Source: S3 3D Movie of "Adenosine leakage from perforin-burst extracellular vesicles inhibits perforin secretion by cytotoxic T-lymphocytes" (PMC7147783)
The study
The authors isolate extracellular vesicles (EVs) from the culture medium of the human breast cancer line MDA-MB-231-luc-D3H2LN and ask how they respond to perforin, the pore-forming protein of cytotoxic T cells, and what the vesicles carry.

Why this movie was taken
To follow individual EVs by high-speed atomic force microscopy when perforin is added. These EVs come from cells treated with IFN-γ for 48 h. They sit on mica in PBS at room temperature; CaCl2, then perforin, is injected into the liquid cell during imaging. No cells and no fluorescence are present. One panel: a grey 3D surface made in ImageJ from a cropped 8-bit height image; taller and brighter means higher. Vertical axis 0-255, with 255 = 80 nm; base 131 x 119 pixels, about 327.5 x 297.5 nm (2.5 nm per pixel). The matching 2D movie was taken at 1 frame per second and plays at 10x speed, so probably about 1 s per frame. The caption puts the start before perforin addition ("at 25 sec", wording ambiguous); the addition is not marked in the two frames seen.

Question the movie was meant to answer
Does the shape or height of EVs on the surface change after perforin is added, and if so how and when?

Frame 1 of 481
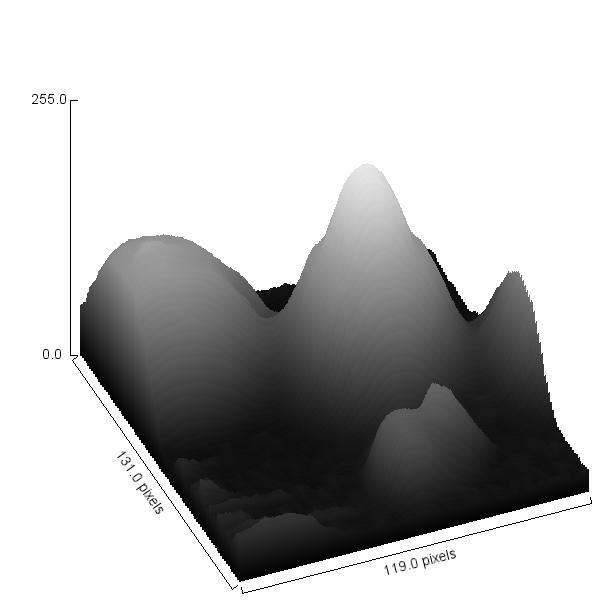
The system is a handful of extracellular vesicles shed by IFN-γ-treated breast cancer cells: lipid bilayers enclosing proteins and RNA in a small volume of fluid. An EV on mica keeps its height through its closed membrane, internal contents and osmotic balance, while adhesion pulls it flatter. Perforin is known from other work to bind membranes through a calcium-dependent C2 domain, then to assemble into rings or arcs that insert as pores [PMC8704153]. Hence CaCl2 goes in first. If perforin breaches these EVs, they might leak and collapse; tightly ordered membranes could instead resist binding.

At the start the larger EVs stand as raised domes, as expected of closed vesicles. The tallest reaches roughly 70 nm. A broader, lower neighbour, partly cut by the crop, stands nearer 57 nm, as does an EV at the opposite edge. In front is a small two-topped particle, either two touching EVs or one irregular one. The faint mounds at the near corner are scan-line streaks over loose material, not settled vesicles. The grey axis stretches only the highest levels, so the tallest EV looks steeper at the top than it is. Tip broadening exaggerates widths, so height is the safer readout. The caption places this before perforin; pores cannot be resolved here.

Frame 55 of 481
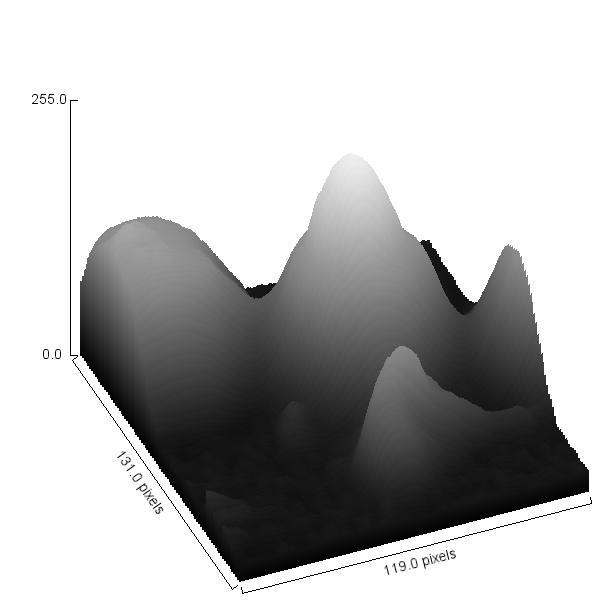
The large EVs keep their closed, load-bearing form: the tallest stays near 70 nm and its broad neighbour and the edge vesicle near 56-57 nm, so none shows the collapse expected if a vesicle leaked and deflated. Their small shared displacement suggests stage drift.

Only the small front particle remodels. Its two tops give way to a taller flat summit by about frame 10, then to one peak with a low flank by frame 19, a form it largely keeps. The flank lies along single scan lines pointing toward the edge vesicle, so a loosely held particle is probably being dragged by the tip; fusion cannot be shown from height alone. If perforin was added near 25 s and frames are 1 s apart, this change came too early to be its effect.

Low streaks at the near edge and a small bump beside the tallest EV come and go, probably weakly adsorbed material. The brief dropout of part of the image at frames 19-20 is not membrane rupture. It is a weaker form of the dark bands seen in the paper's calcium-only movie about when CaCl2 goes in, so it could mark a liquid injection, but nothing here proves it.

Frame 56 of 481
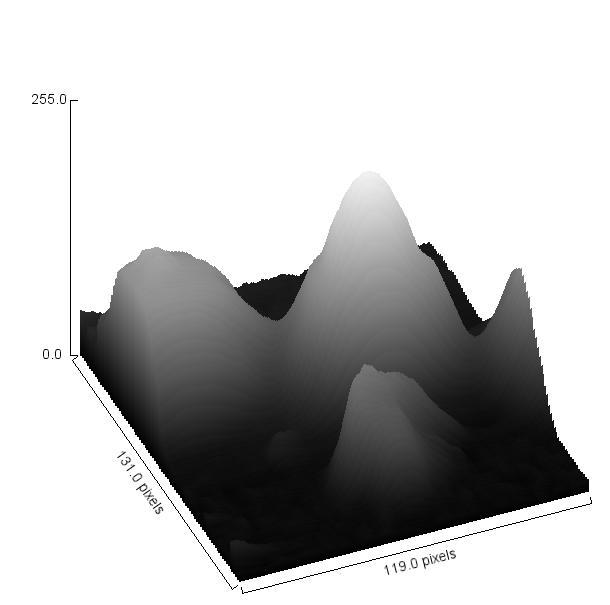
The large EVs stay closed and upright while the sample itself is displaced. The tallest EV, its broad neighbour, the vesicle at the opposite edge and the low bump all shift toward the near edge within one frame. All of them are also squashed along the slow scan direction, which is what an image looks like when the sample moves while it is being drawn. The tallest EV keeps its summit height, so no vesicle has deflated. The broad EV looks smaller because it is compressed in this way and bare mica has come into view behind it; its rougher crest is not evidence of pores.

The small front particle seems to shift toward the large EVs and to gain a sloping shoulder. Its spacing from the tallest EV shortens by about the same fraction as the large EVs are squashed, so scan distortion explains most of this and no rolling or pushing need be invoked. Its height falls only slightly, within its usual variation.

Liquid injection could cause such a jolt, but so could a stage adjustment, and nothing here marks perforin's arrival.

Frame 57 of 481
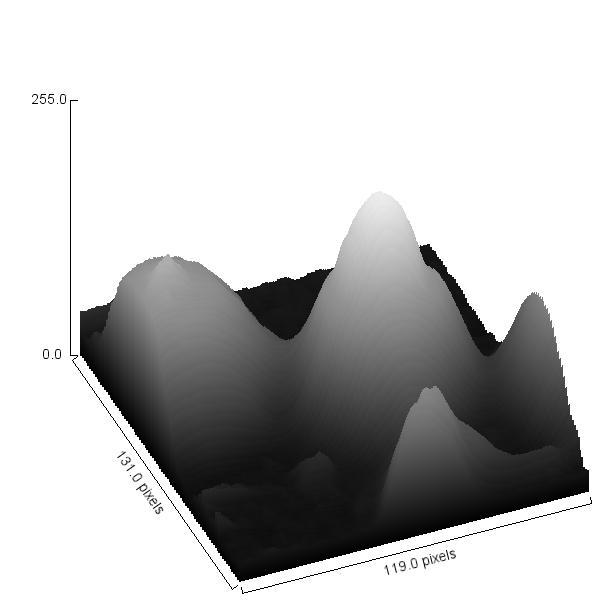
The EVs still behave as closed vesicles. All of them complete a move toward the near edge, in all roughly 50 nm over two frames, and regain their round outlines, so the sample has stopped shifting under the scanner. The tallest EV keeps its bright, smooth summit, so its lower position in the view is no evidence of deflation. The point on the broad EV lies where the crop cuts it, not where its membrane protrudes.

The front particle regains a narrow peak with a low flank, and its spacing from the tallest EV returns to what it was before the jolt. The nearby low bump follows the same shared shift. Because the tip builds each image line by line, the jolt distorted one frame without rearranging the particle; it remained attached to the mica throughout. Nothing here shows perforin acting.

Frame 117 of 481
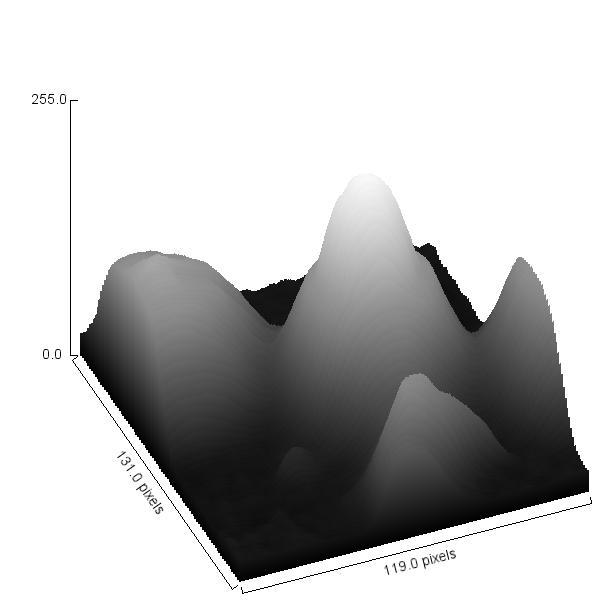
The large EVs hold their volume and closed form throughout, about a minute if frames are 1 s apart. The tallest keeps a smooth dome with its summit at 71-73 nm, and its broad neighbour stays as high. The edge vesicle seems to rise, but probably because drift brings more of its dome into the crop. If perforin arrived near 25 s, these EVs have withstood it for over a minute without measurable deflation. They may resist binding or insertion, but small pores could also let solutes equilibrate without flattening a vesicle.

Only the small front particle keeps changing, and it does so reversibly: a shoulder appears, gives way to a narrow peak with a low flank, then returns, while its summit stays near 44 nm. The flank follows single scan lines, so a soft or loosely tethered part is probably dragged by the tip. Perforin-driven leakage should instead bring lasting height loss.

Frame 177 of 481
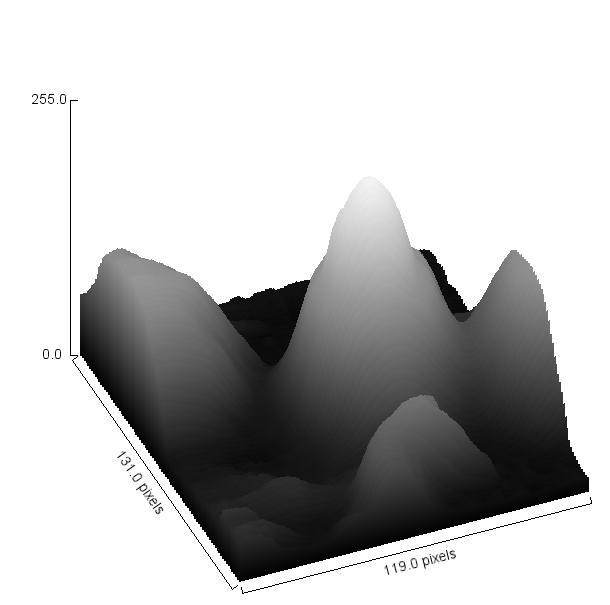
The large EVs still hold their height, so nothing here looks like perforin-driven deflation. The tallest stays near 72 nm. Its apparent dip around frame 127 is shared by the flanking EVs and the bare mica, so it is a shift in the height baseline, not a leak that refilled.

The broad EV does move, though. Its spacing from the tallest EV grows by about 20 nm, mainly between frames 147 and 177, and the gap between them deepens. The spacing between the tallest and edge EVs, in contrast, ends close to where it began. The broad EV therefore probably slid a little over the mica while keeping its crest height; a weakly adhering vesicle nudged by the tip would do this.

The small front particle stretches into a narrow peak with a long, low flank through frame 157, becomes flat-topped at 167, then a broad, rounded mound at 177 that is a few nanometres lower. A soft or loosely held EV probably shifted under the tip. Whether this lowering lasts will be the better test of leakage.

The low mounds near the front corner are scan-line streaks that start from loose material outside the crop; they identify neither perforin nor released cargo.

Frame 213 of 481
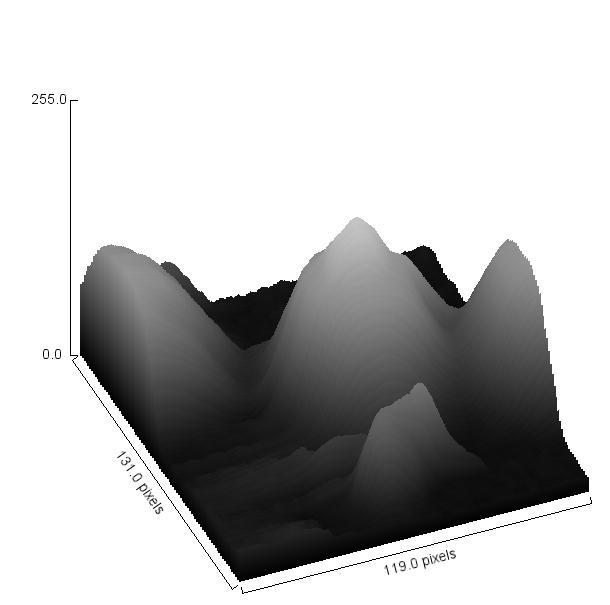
The tallest EV now starts to lose height, the first sustained change in a large vesicle. Its summit holds near 72 nm until about frame 189, then sinks through 213 to about 64 nm, a loss of roughly 8 nm in some 25 s if frames are 1 s apart. The grey surface makes the fall look nearer 15 nm, because its scale stretches the top heights. The same scale draws the summit as a cone on shoulders, although the dome itself stays smooth. The broad EV and the edge vesicle keep their heights, so a shift in the height baseline is unlikely.

The EV's half-height width hardly changes, so it has not obviously spread to match. Perforin pores letting contents out could lower the membrane this way. If perforin arrived near 25 s, the response took almost three minutes, and only one large EV shows it. But in the paper's calcium-only movie of EVs from untreated cells the tallest EV also sinks slowly without perforin, so adhesion or repeated tip contact is a serious alternative.

The front particle alternates between one and two tops and regains its peak, so its lowering at frame 177 was not leakage. Low material appears beside it at 213 along scan lines; it cannot be identified as released cargo.

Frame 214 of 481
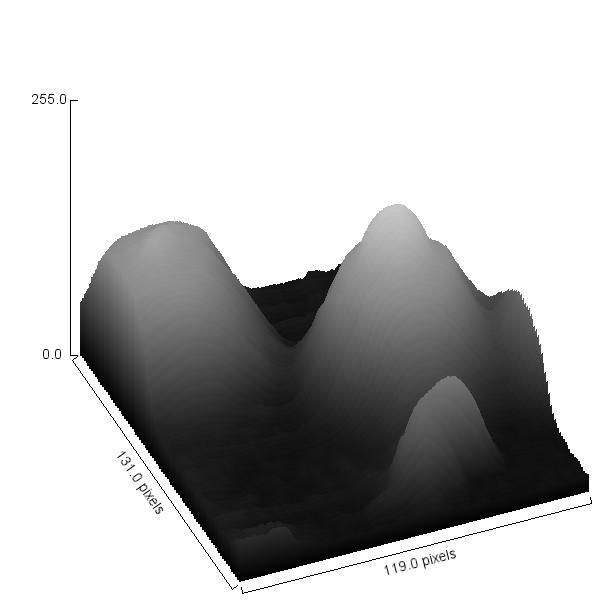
The tallest EV keeps its lowered form through another abrupt jolt, and it does not collapse further. All the EVs jump the same way by roughly 35 nm in a single frame, so the sample moved under the scanner or frames were cut. Allowing for that, the summit's higher position in the view is not re-inflation, as its height is unchanged. The rounder cap on two shoulders marks where the grey scale steepens, not a bulge in the membrane. Gradual softening after perforin remains possible, as does flattening by the tip.

The edge vesicle looks much lower only because most of it has left the crop, while more of the broad EV's dome has entered. Neither shows leakage.

The front particle returns to one rounded peak at similar height. The low material beside it has mostly vanished, so it was probably loosely held or a scan effect, which weakens any reading as spilled cargo.

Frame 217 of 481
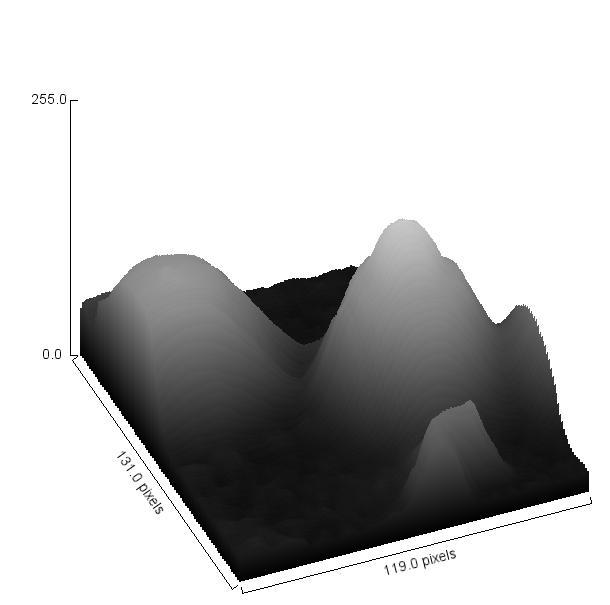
The large EVs keep their shape and height while the sample goes on shifting under the scanner. All three move toward the near edge by roughly 15-20 nm over frames 215-217. The broad EV's crest therefore lies lower in the view, but its height is unchanged, so its membrane has neither softened nor drawn in. The dimmer band behind its crest at frame 216 lasts one frame, and is best explained by movement during the scan and by the crop edge cutting the dome. A leaking vesicle should have lost crest height instead.

The tallest EV stays close to the lowered height it reached at frame 213, so that loss has not become a rapid collapse. If pores opened in it, they are not emptying it over these seconds.

The front particle goes from a rounded peak to a sloping flat top, again within its reversible rearrangements.

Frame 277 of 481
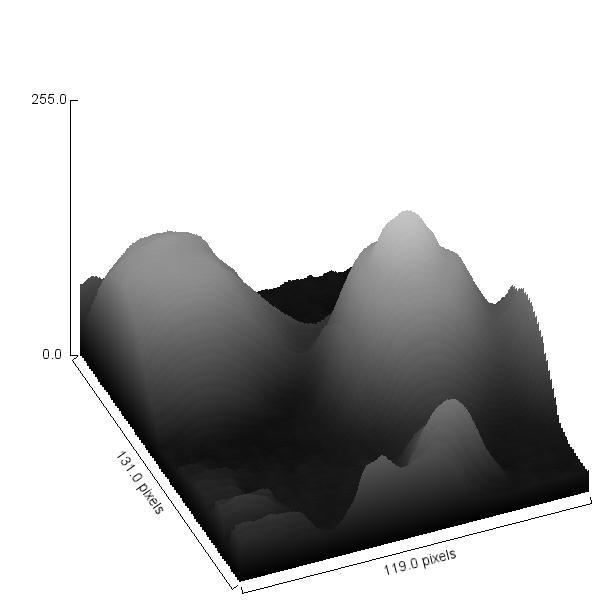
The tallest EV stops losing height: its summit stays near 61-63 nm through frame 277, and its dome remains smooth although the grey scale draws a narrow cap on shoulders. A large breach that emptied it should have continued toward collapse. A partly deflated vesicle that reached a new balance, or one reshaped by the tip and held by its remaining contents, fits better; perforin could have caused the first but is not shown to have done so.

The broad EV keeps its rounded crest and height. The EVs also drift away from the near edge, which explains much of their rise in the view.

The front particle swings between one top and two, and its footprint becomes smaller than before frame 180. At 277 it shows a lower lobe beside a taller peak, but the lobe coincides with a short scan-line streak and is absent just before. A fragment or loose part caught by the tip is therefore likelier than a second EV resolved beside the first. Low mounds reappear at the near corner from about frame 247, again mostly scan-line streaks over loose material.

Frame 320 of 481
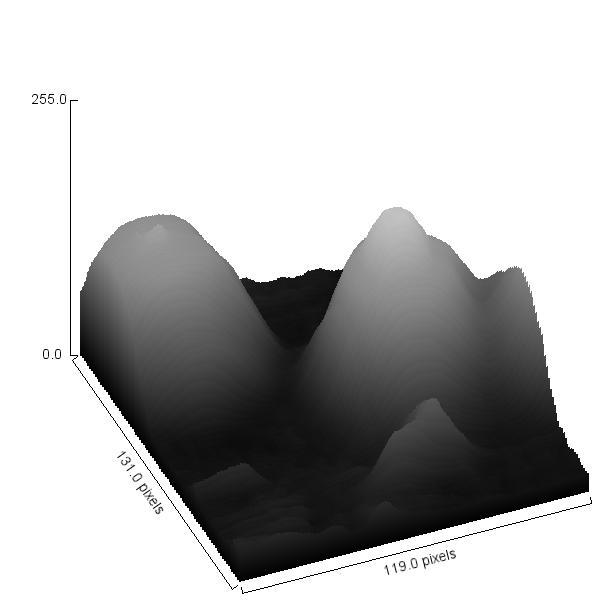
The large EVs hold a stable form through this interval, so whatever lowered the tallest one earlier is not continuing. Its summit stays near 62 nm through frame 320. If perforin arrived near 25 s and frames are 1 s apart, that is almost five minutes without emptying. This fits a one-off partial deflation or reshaping better than continued leakage through open pores. The broad EV also keeps its crest height; the faint bump near its crest at frames 313-320 appears where the grey scale steepens and is not a membrane change. The edge vesicle shows more of its dome mainly because all the EVs drift.

The front particle's separate low lobe is gone by frame 284, and its top then alternates between peaked, flat and rounded. At 320 it is a narrow, sloping ridge about 30 nm high, lower and smaller in footprint than before. It may be losing loosely held material to the tip, or deflating; because it has recovered before, shifting under the tip remains likelier than leakage.

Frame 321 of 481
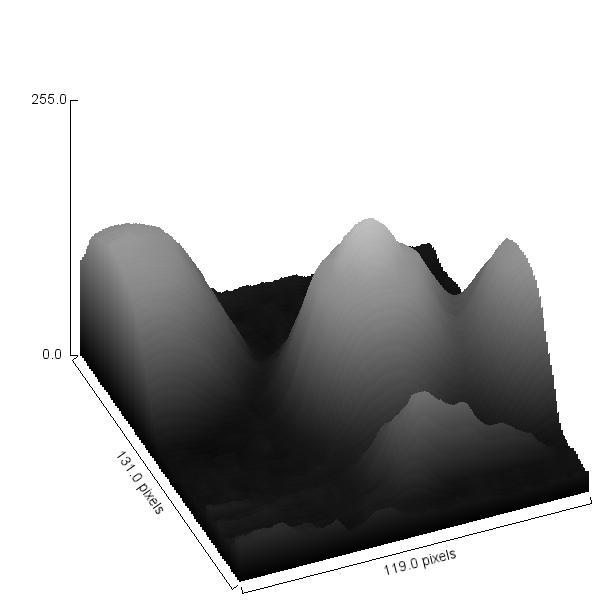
The large EVs come through another abrupt jolt as closed, load-bearing vesicles. The tallest, its broad neighbour and the edge vesicle all move the same way, by very roughly 25 nm in one frame, so the sample shifted under the scanner or frames were cut. The tallest EV keeps its summit height, so its lower position in the view is not deflation. The broad EV narrows because the crop removes part of it, and the edge vesicle looks taller because more of its dome has entered; it has not swollen.

The front particle does not simply follow the shift. Its peak lags nearer the edge vesicle, becomes somewhat higher, and gains a long stepped flank on that side, so its lowering at frame 320 may not last. The flank runs along scan lines, as expected if a loosely held particle was dragged by the tip, though a jolt midway through the scan could also stretch its outline. The low mound in front of the broad EV largely vanishes, as weakly adsorbed material might.

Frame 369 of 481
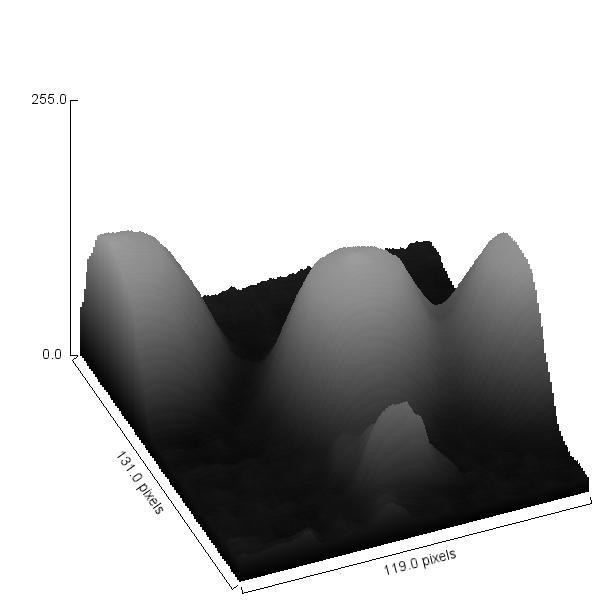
The tallest EV loses height again, so its membrane had only paused; my "one-off" change at frame 320 was wrong. The loss is gradual: the summit eases from about 62 nm at frame 321 to 60 nm near 345, then to about 57 nm by 369. The grey surface shows its pointed cap shrinking and vanishing, but this is only the summit sinking below the level where the grey scale steepens. No separate cap, inner load or attached vesicle is lost, and the dome stays smooth. The broad EV and edge vesicle nearly keep their heights, so baseline shift is unlikely.

A fast fall, a plateau and a slower fall could mean that a perforin-damaged membrane leaked, partly held and leaked again. Slow yielding to adhesion and repeated tip contact fits equally well. The vesicle has lowered but not emptied, and its width has changed little.

The front particle swells into a tall rounded peak at 361, then narrows again by 369, continuing its reversible changes. Nothing ties it to material lost from the tallest EV.

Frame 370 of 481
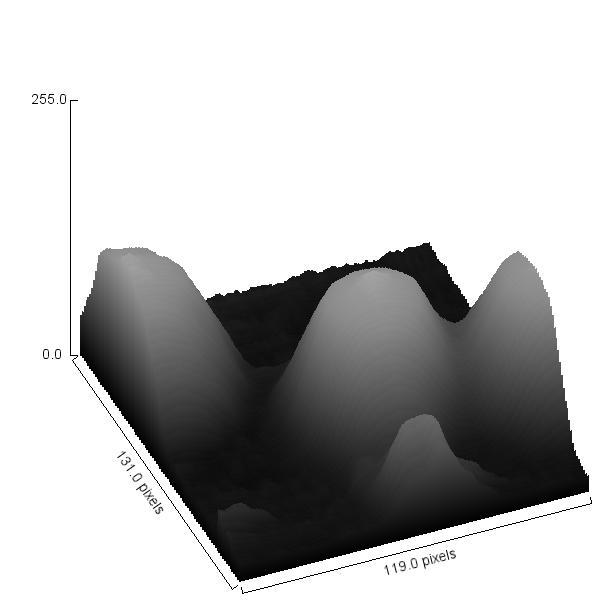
The EVs pass through another single-frame jolt without rupturing. The tallest, its broad neighbour and the edge vesicle all move toward the near edge by very roughly 30 nm, so the sample shifted under the scanner or frames were cut. Liquid flow could do this, but so could a stage or scan correction.

The tallest EV's lower position in the view is therefore not further deflation. Its summit is about as high as at frame 369, and its membrane keeps the same smooth dome. The height loss of the last interval thus survives the jump, as expected if it was real, but one frame cannot show whether leakage continues. The broad EV's slightly uneven crest, where the crop cuts it, does not indicate pores.

The front particle mostly follows the shift, with a rounder top and a low flank now on the edge vesicle's side, within its earlier reversible changes. A low mound appears at the near edge, probably adsorbed material entering view rather than released cargo.

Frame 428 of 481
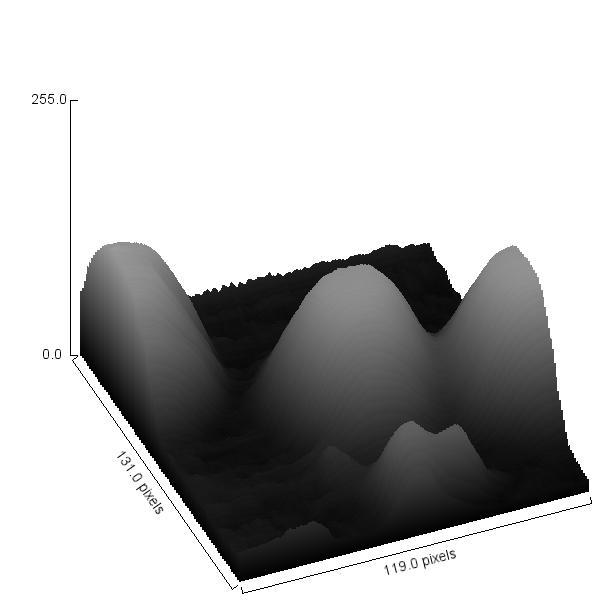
The tallest EV keeps sinking, slowly and without a break, from about 57 nm at frame 370 to about 50 nm by 420, then levels off through 428. Its brightness hides much of this because the grey scale is flattest at these heights, but the EV drops below both its neighbours, which keep theirs. The dome stays smooth. Its half-height width has grown only slightly since it was tallest, so spreading does not clearly account for all the lost height. If leakage through perforin pores caused the loss, it is slow and has not emptied the vesicle; contents, membrane stiffness or resealing could be holding it up. Yielding under adhesion and repeated tip contact fits too. The broad EV narrows mainly as it drifts out of the crop.

The front particle again changes most. It rises into a taller peak of about 46 nm by frame 380, with a low shelf along the scan lines toward the edge vesicle at 389-409, still peaks at 412, then sinks and splits into two tops at 428. Such forms have come and gone before, so a soft or loosely held particle moved by the tip remains likelier than leakage. A small bump beside it at 428 cannot be identified as released cargo.

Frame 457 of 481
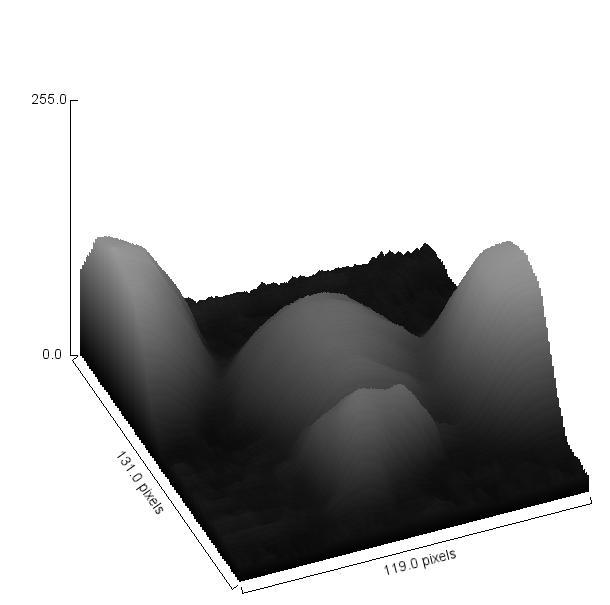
The tallest EV now flattens abruptly, unlike its slow decline so far. Its summit eases from about 50 to 48 nm through frame 447, is near 45 nm at 451, then falls to about 31 nm by 457, roughly 14 nm in six seconds if frames are 1 s apart. Its outline widens by about a fifth as it sinks. Much of this drop is therefore the vesicle spreading on the mica rather than emptying. Both flanking EVs keep their heights, arguing against a baseline shift.

A membrane that suddenly loses tension, perhaps after perforin damage, would let adhesion pull it flatter like this, about seven minutes after addition if that was near 25 s. A soft membrane pushed by the tip could do the same. No such sudden fall occurs in the paper's calcium-only movie, but that movie lasts only about five minutes.

The front particle keeps switching between tall peaks, as at 438, 449 and 456, and broad, flat-topped mounds, as at 447 and 457. It now crowds the flattened EV, whose edge has spread toward it; contact or tip-driven movement is possible, but neither fusion nor uptake of its contents is shown.

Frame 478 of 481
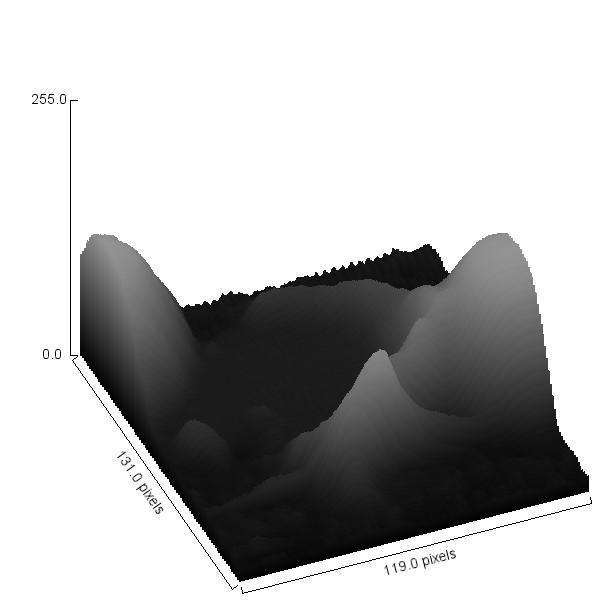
The tallest EV ruptures: a hole opens in its membrane and the vesicle goes from a low dome to a flat sheet. It holds about 30 nm through frame 465 and sags slightly at 466. At 467 a gap appears in its near side, beside the front particle. The gap widens each second, clearing the centre by 471-473, and leaves an even floor about 5 nm above the mica. The whole opening takes about 6-7 s if frames are 1 s apart. The floor's height matches one hydrated lipid bilayer on mica [PMC3588056], so it is probably the vesicle's membrane spread as a patch. The ridge that rises at 467 is the edge of the retreating membrane; it ends as a crescent-shaped rim on the far side and against the edge vesicle. Small mounds at the near side by 471 could be membrane fragments or released contents.

An opening that starts small and grows fits a membrane weakened by perforin, over seven minutes after addition if that was near 25 s. The paper's movie of perforin-treated EVs from untreated cells shows similar bursting, with flat floors and raised remnants. But the hole begins next to a particle the tip keeps dragging, so mechanical tearing is not excluded. Both flanking EVs stay tall.

The front particle sharpens into a tall peak, perhaps with displaced membrane against it.

